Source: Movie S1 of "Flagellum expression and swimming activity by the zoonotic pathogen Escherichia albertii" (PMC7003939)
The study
Escherichia albertii is a gut pathogen of birds and people, generally reported as non-motile under standard laboratory conditions, although intact flagellum operons have been reported in its genome. The authors put strains into media resembling surface water soiled by bird droppings, and into diluted laboratory broth, at several temperatures, and examine the cells by light and electron microscopy and in soft agar.

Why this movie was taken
It shows live cells of one strain, 3908, incubated at 20 °C in 10% pigeon-dropping suspension (droppings from Site A in water from Pond A, passed through a 0.22 µm filter). In the study's method, cells are first grown in tryptic soy broth at 42 °C, spun down, resuspended and inoculated into the test medium, then viewed between slide and coverslip by phase contrast. There is one panel and no fluorescent marker is described. The incubation time before filming and the frame interval are not given, and no clock is printed. Scale bar 20 µm.

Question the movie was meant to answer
How do individual cells of this strain behave in this medium at 20 °C, and do they show any active movement?

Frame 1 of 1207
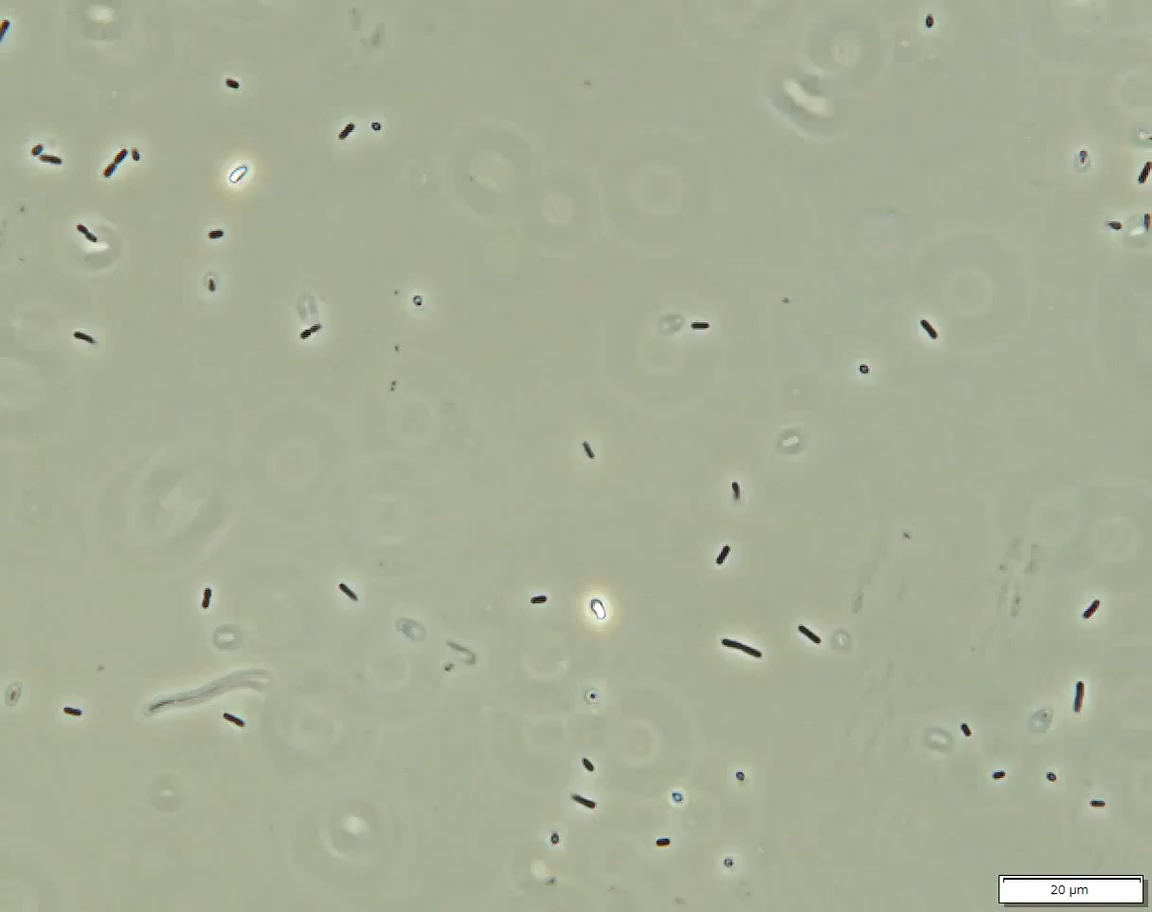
Escherichia albertii is a rod-shaped, Gram-negative gut bacterium and a close relative of E. coli. In E. coli, the regulator FlhDC switches on a cascade of genes that builds flagella, and ion flow across the inner membrane turns the motor at each filament's base. Counter-clockwise rotation bundles the filaments and drives a run, while a clockwise switch makes the cell tumble. Assembly is costly, so many enteric bacteria tie it to temperature, nutrients and osmolarity. Strain 3908 has moved from warm, rich broth to a cool, dilute dropping filtrate, and the question is whether its cells swim there.

The cells are sparse and mostly separate, about 2–3 µm long and phase-dark, as expected of intact cells with dense cytoplasm. One rod near 5–6 µm and several end-to-end pairs suggest recent or unfinished division, though not that growth continues now. Dots and small rings are probably rods seen end-on, and blurred ones lie at other depths, so many cells are suspended. The few bright bodies and the long pale filament are unidentified.

Flagella are too thin to see here, and one still cannot show swimming. Active cells should travel in sustained, individually directed paths; Brownian motion would only jiggle them, and flow would carry neighbours together.

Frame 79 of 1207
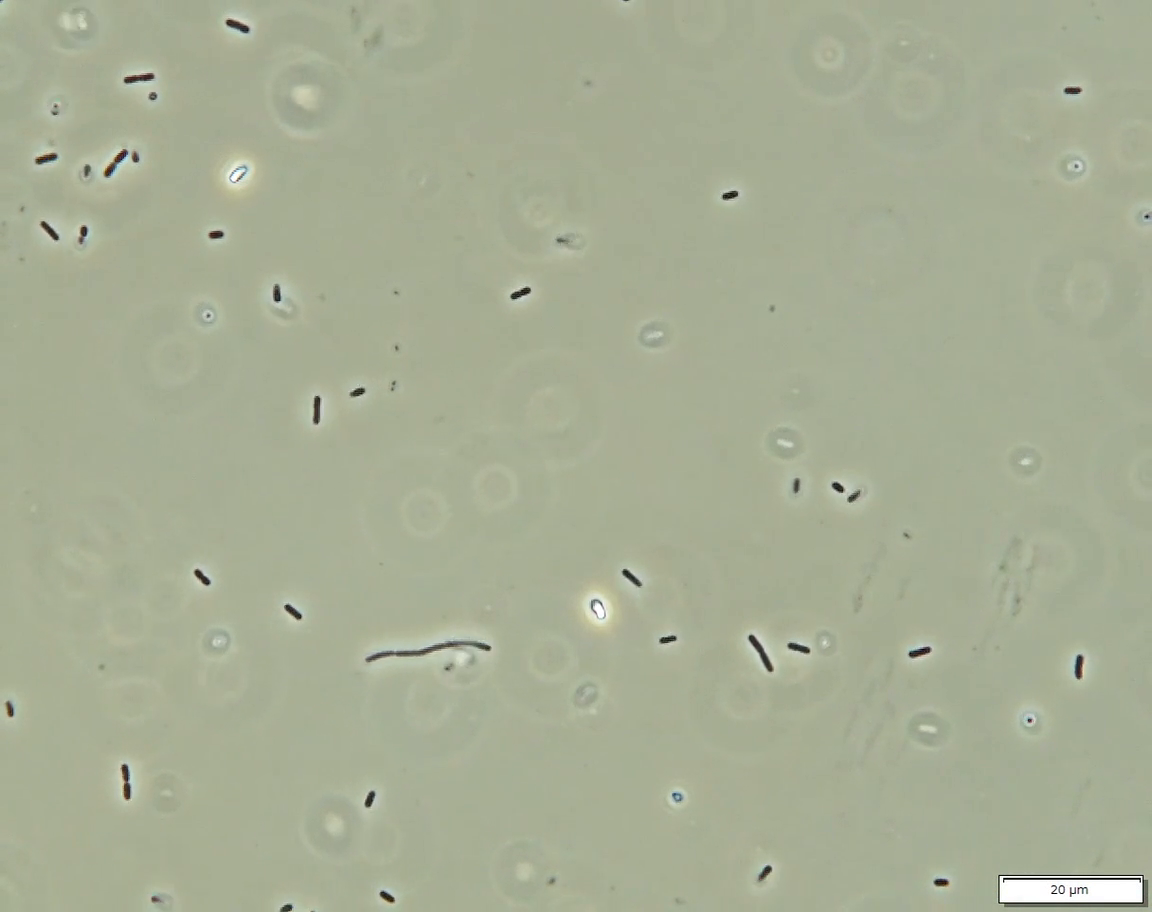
The strain 3908 cells are swimming, and most curve the same way. Several rods sweep long clockwise arcs, one turning about 180° over nearly 60 µm and others by 90–160° over about 50 µm. Another travels about 60 µm in a nearly straight line, while the long filament slides steadily the opposite way, by roughly 30 µm. Uniform flow could not carry neighbours on such different courses, and Brownian motion would neither sustain them nor favour one hand. E. coli swims in clockwise circles close to a solid boundary (PMC4438609), so flagellar rotation beside glass is the likely drive, although the filaments are unseen and the repeated frames give no reliable speed.

The filament, left unidentified earlier, comes into focus leading end first and proves to be a slender phase-dark body about 17 µm long with faint breaks, so probably a chain of cells that elongated without separating. In E. coli, elongated cells can swim with flagella spread along the body.

Not every cell travels. A pair and a rod below the upper-left bright body hold their places, perhaps stuck to the glass. A rod left of the pair spins clockwise on the spot through nearly three turns without reversing, as a motor turning a tethered body would. The 5–6 µm rod mostly pivots where it lies, which could mean a tethered or weakly powered cell. Motility therefore appears uneven across the population.

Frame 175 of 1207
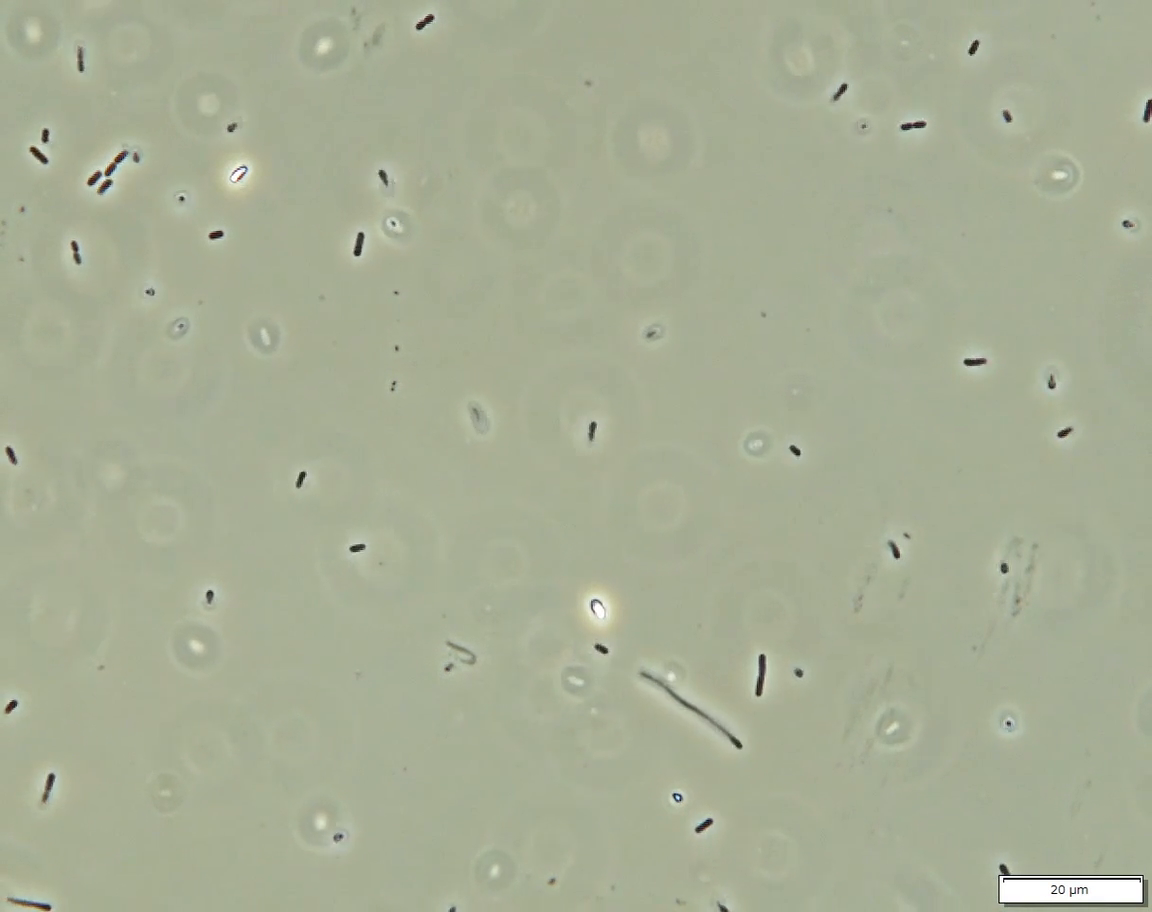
Many strain 3908 cells keep swimming, so motility is sustained, and nearly all still bend clockwise. Single rods cover about 55–75 µm here, some turning by 100–180° and others running almost straight, with no clear tumble. The bright bodies and small specks stay put, which rules out bulk drift.

The filament advances about 37 µm, more slowly than those rods but steadily, as its heading turns clockwise by roughly 40°. The gradual arc suggests continuous thrust without an abrupt tumble, although drag along a bent, flexible body could also turn this one. The faint breaks are no longer clear, so it may be one undivided cell rather than a chain, and its flagella remain unproven.

A third rod settles beside the stationary pair and stays; a fourth reaches it by the end, after a run of about 70 µm that bends clockwise by roughly 100°. Division of the pair is an unlikely source, as both its cells persist unchanged. Swimming therefore brings cells to the glass, where some may stick. The rod left of the pair makes more than three further clockwise turns on the spot without reversing. The 5–6 µm rod again only pivots, consistent with tethering.

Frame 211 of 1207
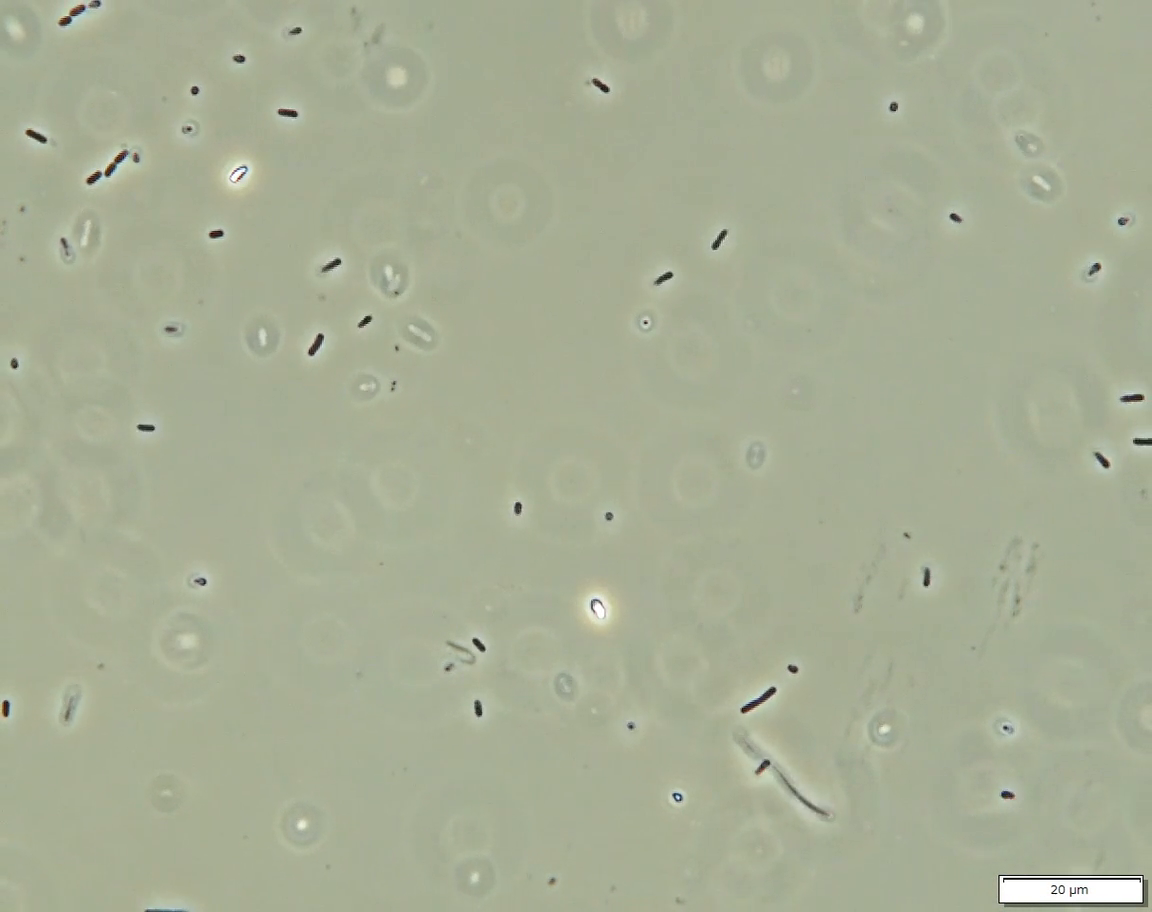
Neighbouring strain 3908 rods power themselves on separate courses. Two below the upper-left bright body pass in opposite directions, covering about 22 and 14 µm; their smooth paths, both bending gently clockwise, resemble sustained runs, probably flagellar, with no clear tumble.

The fourth rod beside the pair leaves and swims about 27 µm, so its contact was brief. Another rod passes the pair and blurs as it changes depth, while the third remains. Swimming therefore brings cells near the glass or each other without committing them to stick.

The filament advances about 16 µm at much its earlier pace while its body bends. Its flexibility could reflect elongation, flagellar thrust spread along its length or drag, which this movie cannot separate.

The 5–6 µm rod turns roughly 50° but also shifts about 3 µm, weakening the case for a fixed attachment through its body; a loose flagellar tether or weak propulsion remains possible.

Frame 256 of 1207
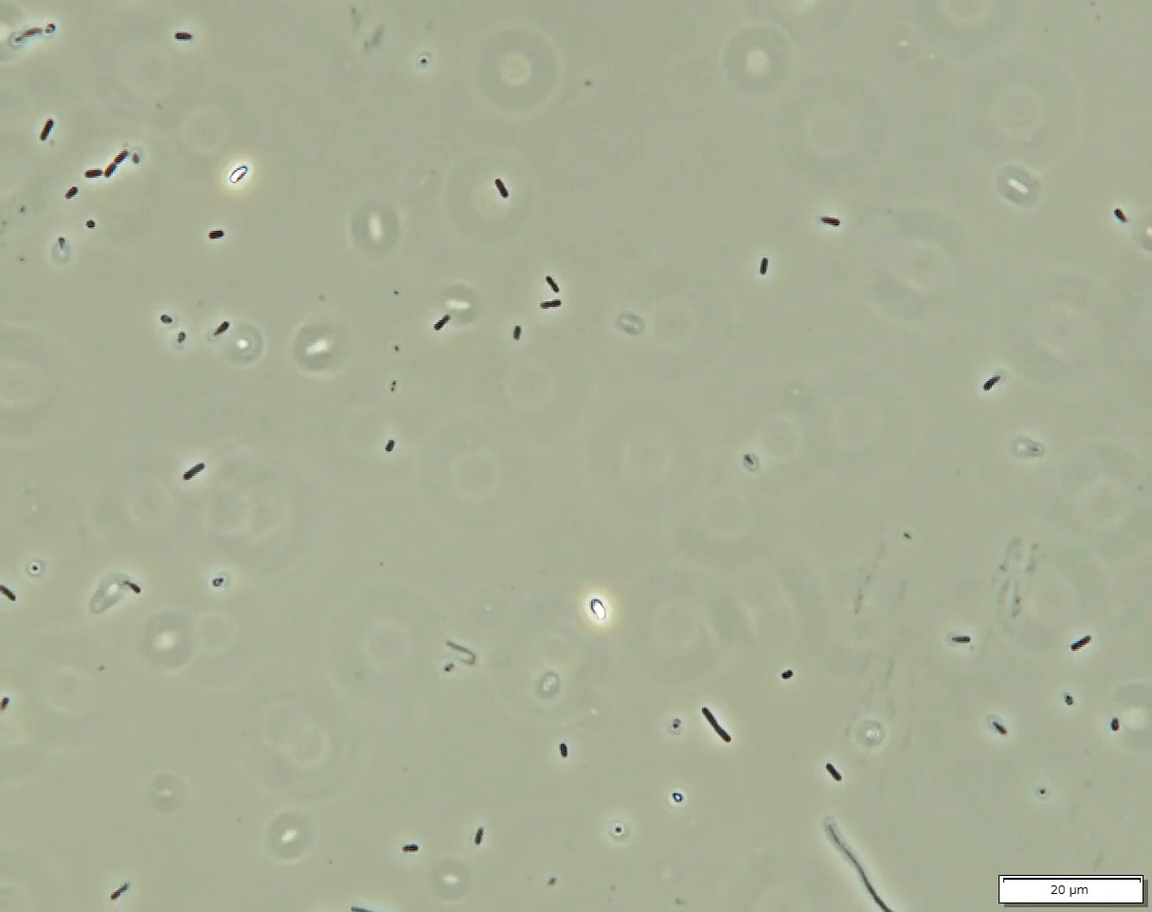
Strain 3908's rods keep bending in one sense, as rotary propulsion beside a surface would make them. Four separate rods, in the upper middle of the field and near its right side, cover about 25–36 µm each, all veering clockwise; one turns by roughly 85°. Random wobble would not favour one hand. In E. coli, a counter-clockwise-turning flagellar bundle and counter-rotating body are dragged sideways in opposite directions by nearby glass, so cells circle with a fixed handedness. These rods are probably running along a coverslip or slide surface, with no clear tumble.

The 5–6 µm rod also turns steadily clockwise, by nearly 90°, while moving about 7 µm with its body angled some 20–50° into the curve for most of the way. A small neighbour barely shifts, so drift is unlikely. An ordinary swimmer would travel along its body axis, so this cell may be a weak, off-axis swimmer or may be circling a flagellum caught on the glass.

The filament slides about 17 µm and is leaving the field, still flexing. The original pair beside the attached rod stays put, so motility remains uneven.

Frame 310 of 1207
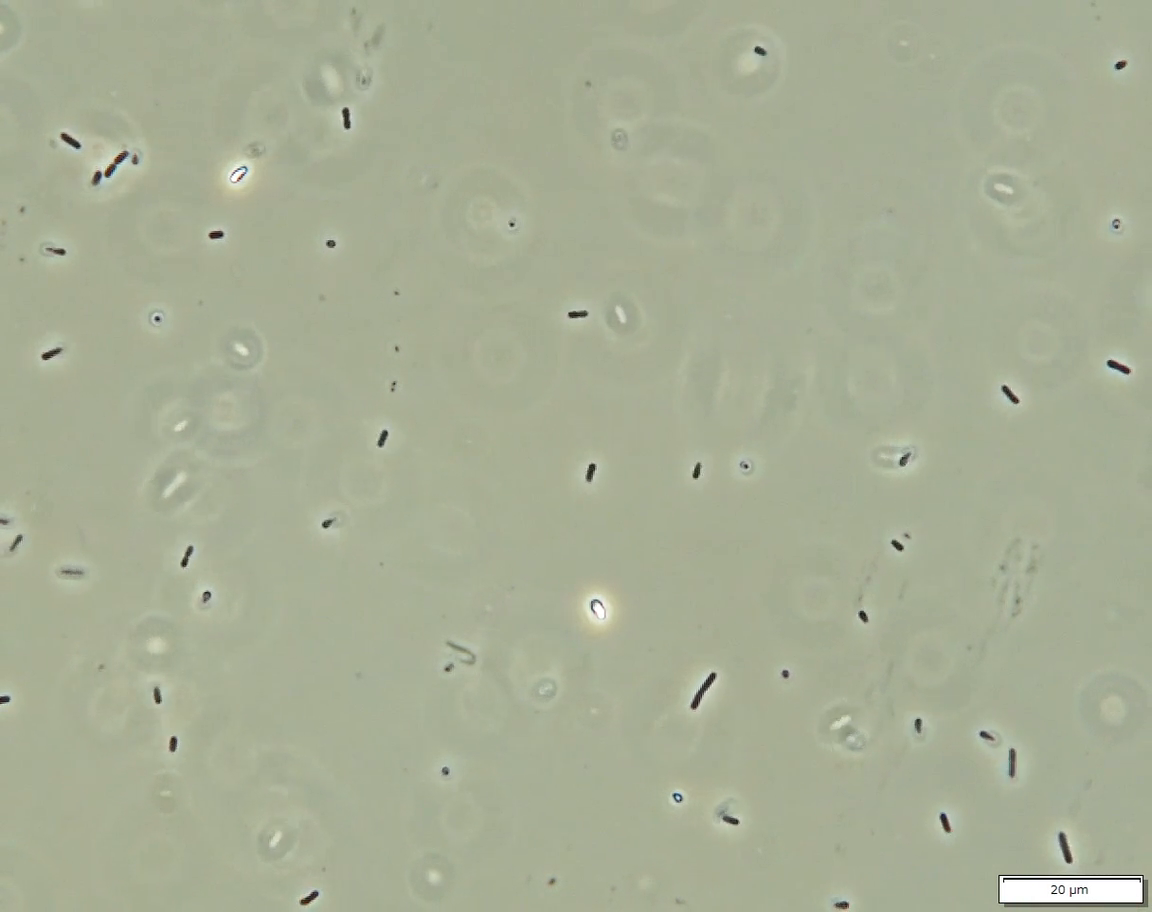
Strain 3908 keeps swimming at much the same level, and the clockwise bias of its paths largely holds. In the lower left, one rod sweeps about 26 µm while turning roughly 50° clockwise, and a second veers the same way over a similar distance. Two more bend clockwise above the central bright body. One nearby rod instead bends counter-clockwise as it blurs, so the bias is not universal; that cell may be at another depth, free of the glass that imposes the curve. None of these rods shows a clear tumble.

Speeds differ: another lower-left rod, bending gently counter-clockwise, covers about 42 µm, nearly twice the distance of its clockwise neighbour over equal intervals, perhaps reflecting flagellar number, motor power or less drag from the glass.

The 5–6 µm rod turns about 70° more clockwise while shifting about 5 µm, and the filament leaves the field. The third rod's free end swings clockwise beside the unmoved pair, passes through an end-on posture and comes back almost to its starting angle. It is therefore held at one end, and a motor probably turns it, since thermal wobble would not keep to one direction.

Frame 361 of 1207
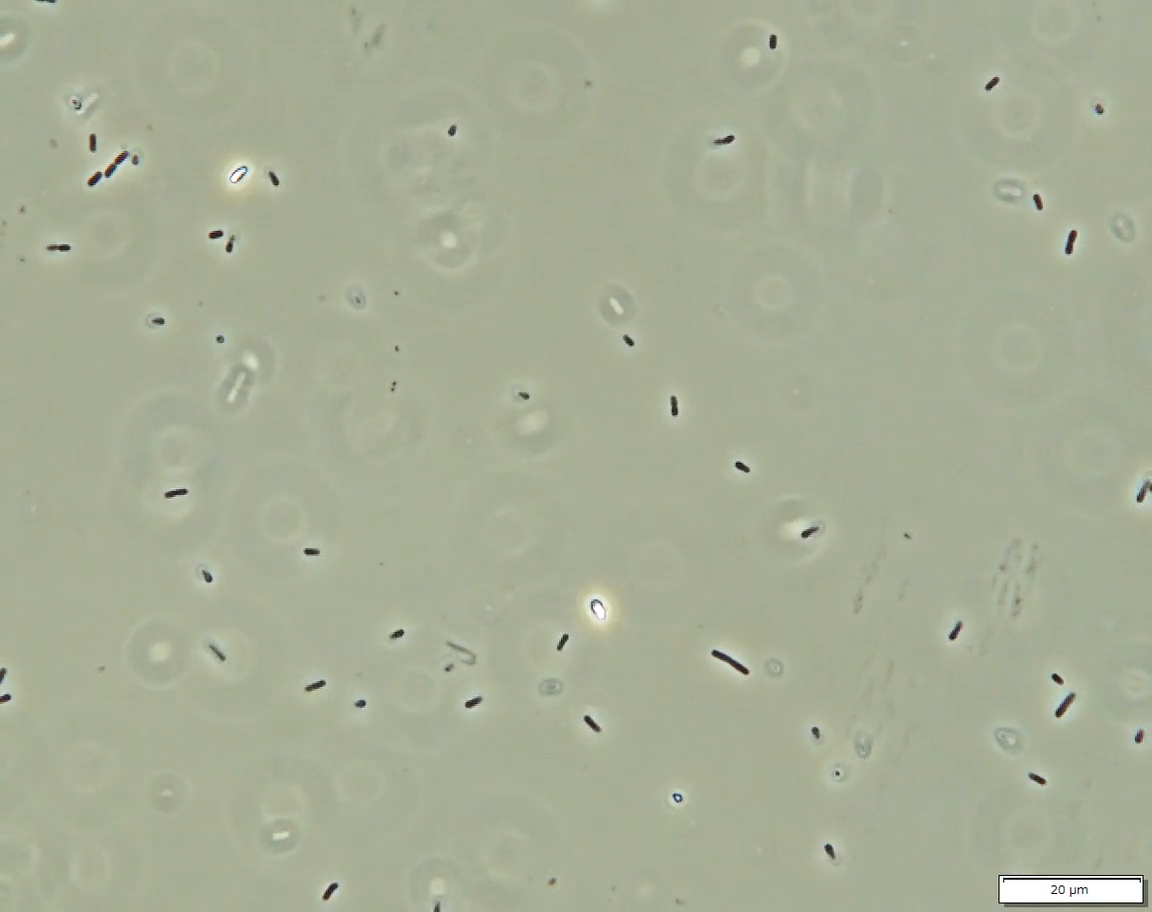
Strain 3908 cells keep circling clockwise whichever way they travel, further support for rotary propulsion beside one glass surface. Near the field's right side, one rod swims upward about 20 µm and turns roughly 60°, a second loops up and over for about 36 µm and turns roughly 120°, and a third swims downward about 32 µm and turns roughly 40°. These arcs imply radii of about 14–33 µm, comparable to E. coli circling near glass.

Another rod runs almost straight for about 42 µm, twice as far as its upward-moving neighbour, while its body axis swings about its path. That wobble could be the body's counter-rotation around an off-axis flagellar bundle; no clear tumble appears.

The 5–6 µm rod traces a much tighter clockwise arc, turning about 85° over roughly 6 µm. In E. coli models and experiments, longer cells circle more widely, so weak thrust or a flagellum snagged on glass may contribute. The original pair and attached third rod stay put.

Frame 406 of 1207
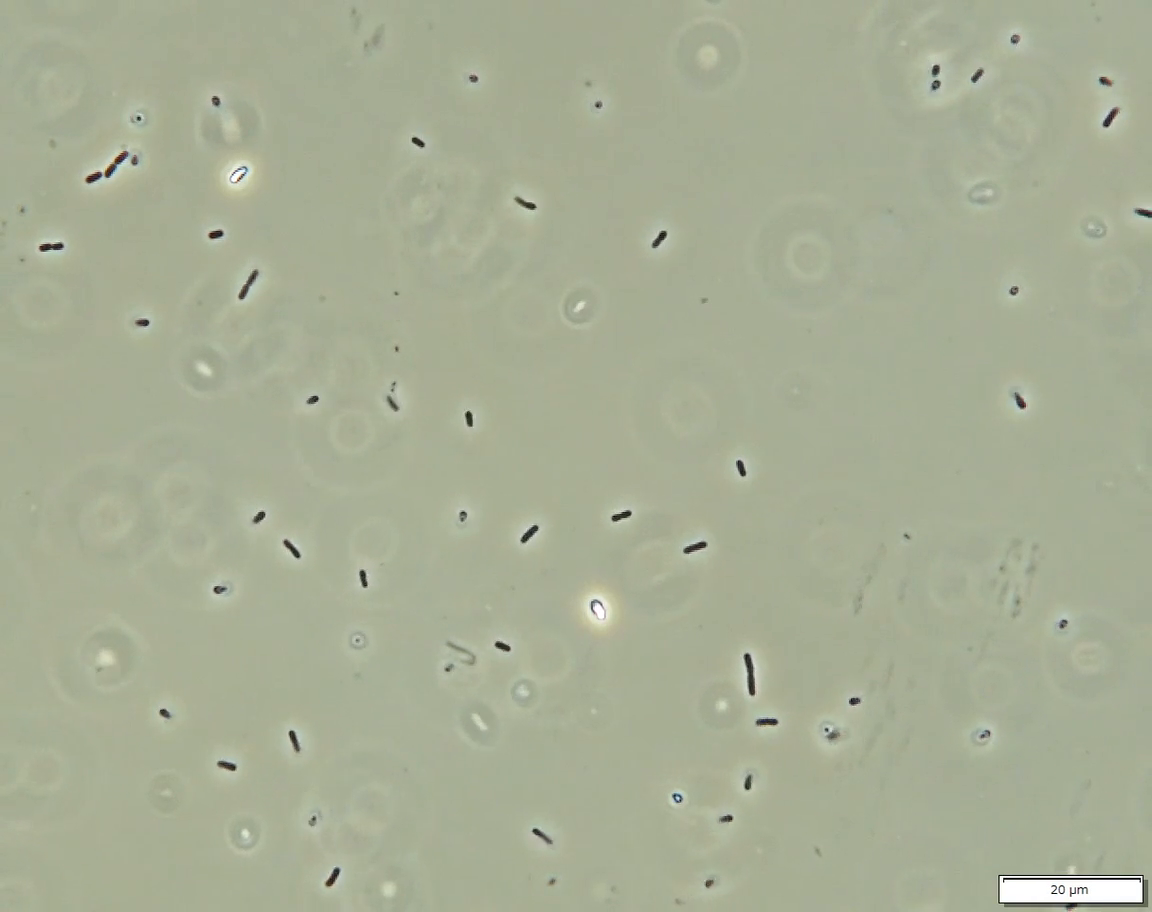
Strain 3908 also swims while cells are still joined: an end-to-end pair about 5 µm long comes into focus below the upper-left bright body and advances about 9 µm as a unit, constriction visible. Incomplete separation therefore does not stop motility. The original stationary pair is more likely held by adhesion or unpowered, though its flagella cannot be judged.

Free rods keep the clockwise bias. In the lower left, one goes rightward about 18 µm and bends down by roughly 55°; another goes leftward about 33 µm and veers upward. A third bends clockwise only after sharpening into focus, consistent with curvature imposed by nearby glass.

The 5–6 µm rod almost stalls, then turns about 55° clockwise while shifting only 3 µm. This uneven motion weakens the picture of a steady slow swimmer and favours intermittent thrust or a snagged flagellum. A rod near the bottom edge, in the lower left, spins clockwise on the spot through about one and a half turns without once reversing. That is too one-sided for thermal wobble, so a motor is probably turning a tethered body.

